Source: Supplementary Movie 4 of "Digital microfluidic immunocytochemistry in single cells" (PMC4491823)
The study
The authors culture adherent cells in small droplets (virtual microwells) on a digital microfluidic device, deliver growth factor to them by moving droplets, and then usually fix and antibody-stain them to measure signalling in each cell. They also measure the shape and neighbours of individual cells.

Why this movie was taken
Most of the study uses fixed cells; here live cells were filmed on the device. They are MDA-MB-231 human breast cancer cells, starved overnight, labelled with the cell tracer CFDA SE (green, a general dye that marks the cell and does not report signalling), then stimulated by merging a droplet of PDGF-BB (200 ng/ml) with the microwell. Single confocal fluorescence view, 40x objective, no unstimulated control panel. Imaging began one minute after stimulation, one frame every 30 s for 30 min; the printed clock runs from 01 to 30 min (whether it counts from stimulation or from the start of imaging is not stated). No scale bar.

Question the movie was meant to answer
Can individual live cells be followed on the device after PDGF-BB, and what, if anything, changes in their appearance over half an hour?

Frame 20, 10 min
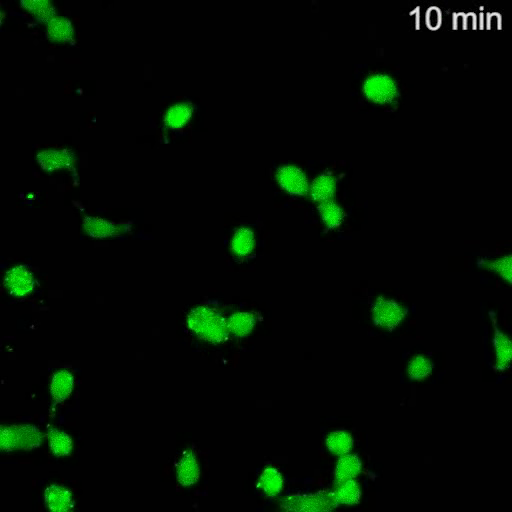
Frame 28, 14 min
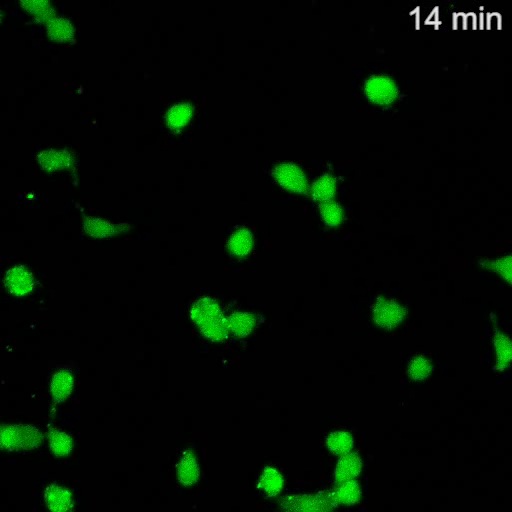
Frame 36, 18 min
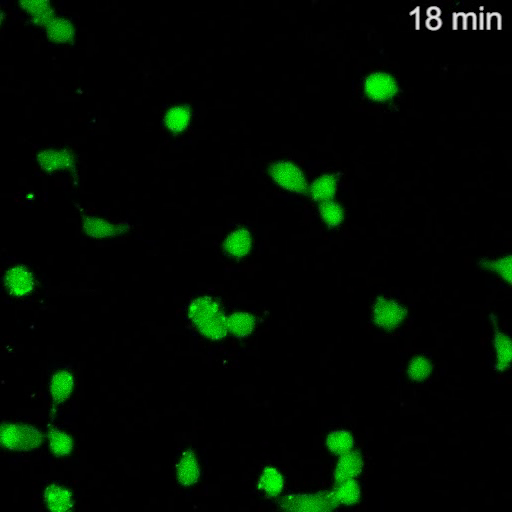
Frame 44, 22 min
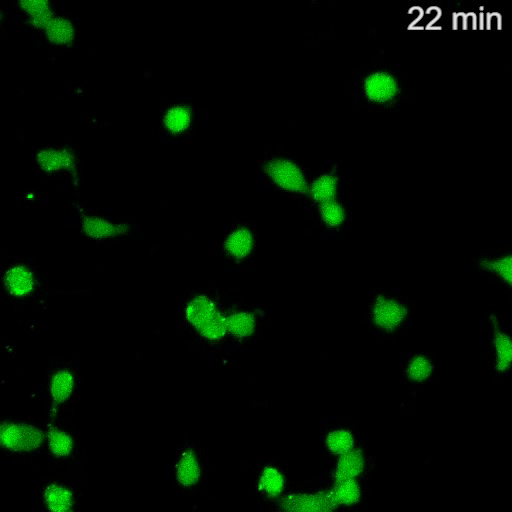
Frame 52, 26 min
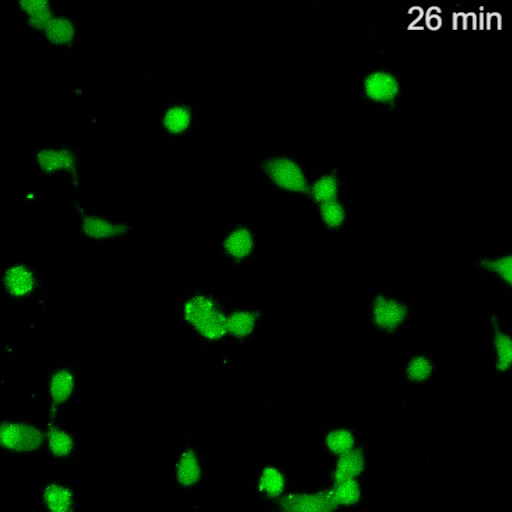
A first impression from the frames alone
One speckled body resolves into two lobes with bright puncta at the rim and near the junctions. Seen: one broad speckled body early on develops a waist from about 10-14 min and is clearly two-lobed by 30 min. The upper lobe moves away while the lower lobe keeps touching the smooth partner. Puncta stay concentrated at the outer rim, the waist and the contact with the partner rather than scattering evenly. Inference: two overlapping cells sliding apart, perhaps recent daughters with a similar vesicle load. One binucleate or constricting cell is also possible. If it is two cells, single-cell segmentation at an early fixed time point would count them as one, which matters for a study that measures neighbours cell by cell.

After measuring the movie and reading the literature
Large speckled cell body turns and pinches slightly
One large speckled body, possibly two breast cancer cells lying partly on top of each other, turned by about 40 degrees in six minutes and then kept a shallow waist, an ordinary movement for pairs of these cells.

The test that would settle this, a nuclear or membrane marker across the waist, cannot be run on this movie. What follows rests on one body in one field, with no unstimulated control.

Seen. A large speckled body touches a smooth cell on its right. The field hardly drifts. For about eight minutes the body lies flat. Between frames 16 and 28 its long axis turns by about 43 degrees and then stalls, and it lengthens from 43 to 52 pixels. A shallow waist appears. It exceeds the largest single-object values in 19 of 20 late frames and in none of the first 15; in the late frames none of 13 tracked single objects reaches them. A visibly touching pair is pinched about three times more deeply. So the change is more than noise, but 'clearly two-lobed' is too strong: the outline stays nearly convex and no dark line crosses it.

Against the first reading. Turning the early outline rigidly by 42 degrees reproduces the later one with 87% overlap, so the body mainly turns as a unit and the lobes were not shown to slide apart. Puncta are sparser at the waist than on the rest of the rim, only slightly denser at the partner contact, and rim preference is common in other cells. Peak-to-mean brightness rises slightly, so it gives no support to reduced overlap, and dye content cannot count cells, since one single object carries as much as a known pair.

Inferred. Two partly overlapping cells remains the best reading, about 60%, because late on the body is larger than every single object measured and only it among them has the waist. One large or binucleate cell is the main rival, about 30%. Kinship, cause and any role of PDGF-BB are untested.

The counting point is partly borne out. With a segmentation modelled on the paper's threshold, all 16 settings count one object at frame 8. At frame 60, 8 of 10 native-resolution settings split it, but only 2 of 6 coarse ones. Whether splitting is correct is unknown, and this is not the authors' pipeline.

The source paper uses the movie only to show that live imaging works; no figure or supplement caption covers this event. The nearest published result is that 57 pairs of this same line almost invariably rotate, stretch and swap position; the turn here is more rigid and brief. Merging of touching cells by segmentation is well known. The only other movie opened has no cells. What is left as new is a single sighting on this device.

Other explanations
1. One large or binucleate cell turning and changing shape, about 30%. For: the rigid turn, no seam, shallow waist, unreliable dye count. Against: size and waist exceed all 13 single objects in late frames.
2. Recent daughters (a subtype of the two-cell reading, perhaps a quarter of it). For: similar speckling; low-density pairs often come from division. Against: no midbody or lineage marker; speckling also occurs in other cells in the field.
3. Division in progress, about 5%. Against: waist only about 8% in width, no furrow closes in 30 min.
4. Focus or compression artefact, about 5%. Early frames are blocky. Against: graded over many frames; 0 of 13 single objects develop such a waist.
A PDGF-BB cause cannot be judged: no unstimulated panel.

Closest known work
Nearest: PMC8491951 (opened). 57 MDA-MB-231 doublets on a flat substrate almost invariably rotate, mean period 305 +/- 371 min, with stretching and position swapping, explicitly not simple rigid rotation. Same: cell line, turning of an apparent pair, some lengthening. Differs: no PDGF, hours of tracking; here one body, a largely rigid 42-degree turn at about 7 deg/min for 6 min and then a stall, a third cell attached, two cells unproved. Left as new: only that it is seen on this device after PDGF-BB, once.
PMC7985374 (opened): MDA-MB-231 doublets staying together after division, in confining channels.
PMC7723299 (opened): touching cells are often merged by segmentation; a general warning.
PMC12368049 (abstract only): overlap creates spatial doublets in transcriptomics.

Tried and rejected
First crop cut off the upper lobe; redone. Plain punctum detector gave the same rim bias in smooth cells; replaced, still no difference from other cells. The first single-object control capped area at 1000 px and so could not show large cells; rerun without the cap after a run that returned no output. The uncapped run had 13 tracked single objects, one known pair and one merged trio. Peak-to-mean test came out against the overlap reading.
Counting test modelled on Otsu x 0.7, not the authors' pipeline: at frame 8 all 16 settings give one object; in frames 1-18 the only exception is frame 3 in 2 settings. At frame 60, 8 of 10 native-resolution settings give two or more (some 3 or 4, over-splitting), but only 2 of 6 coarse-pixel settings do; pixel scale assumed. My earlier wording that late counts mostly stay one applies only to coarse pixels. Intensity boxes from which cells moved out were not used for bleaching.

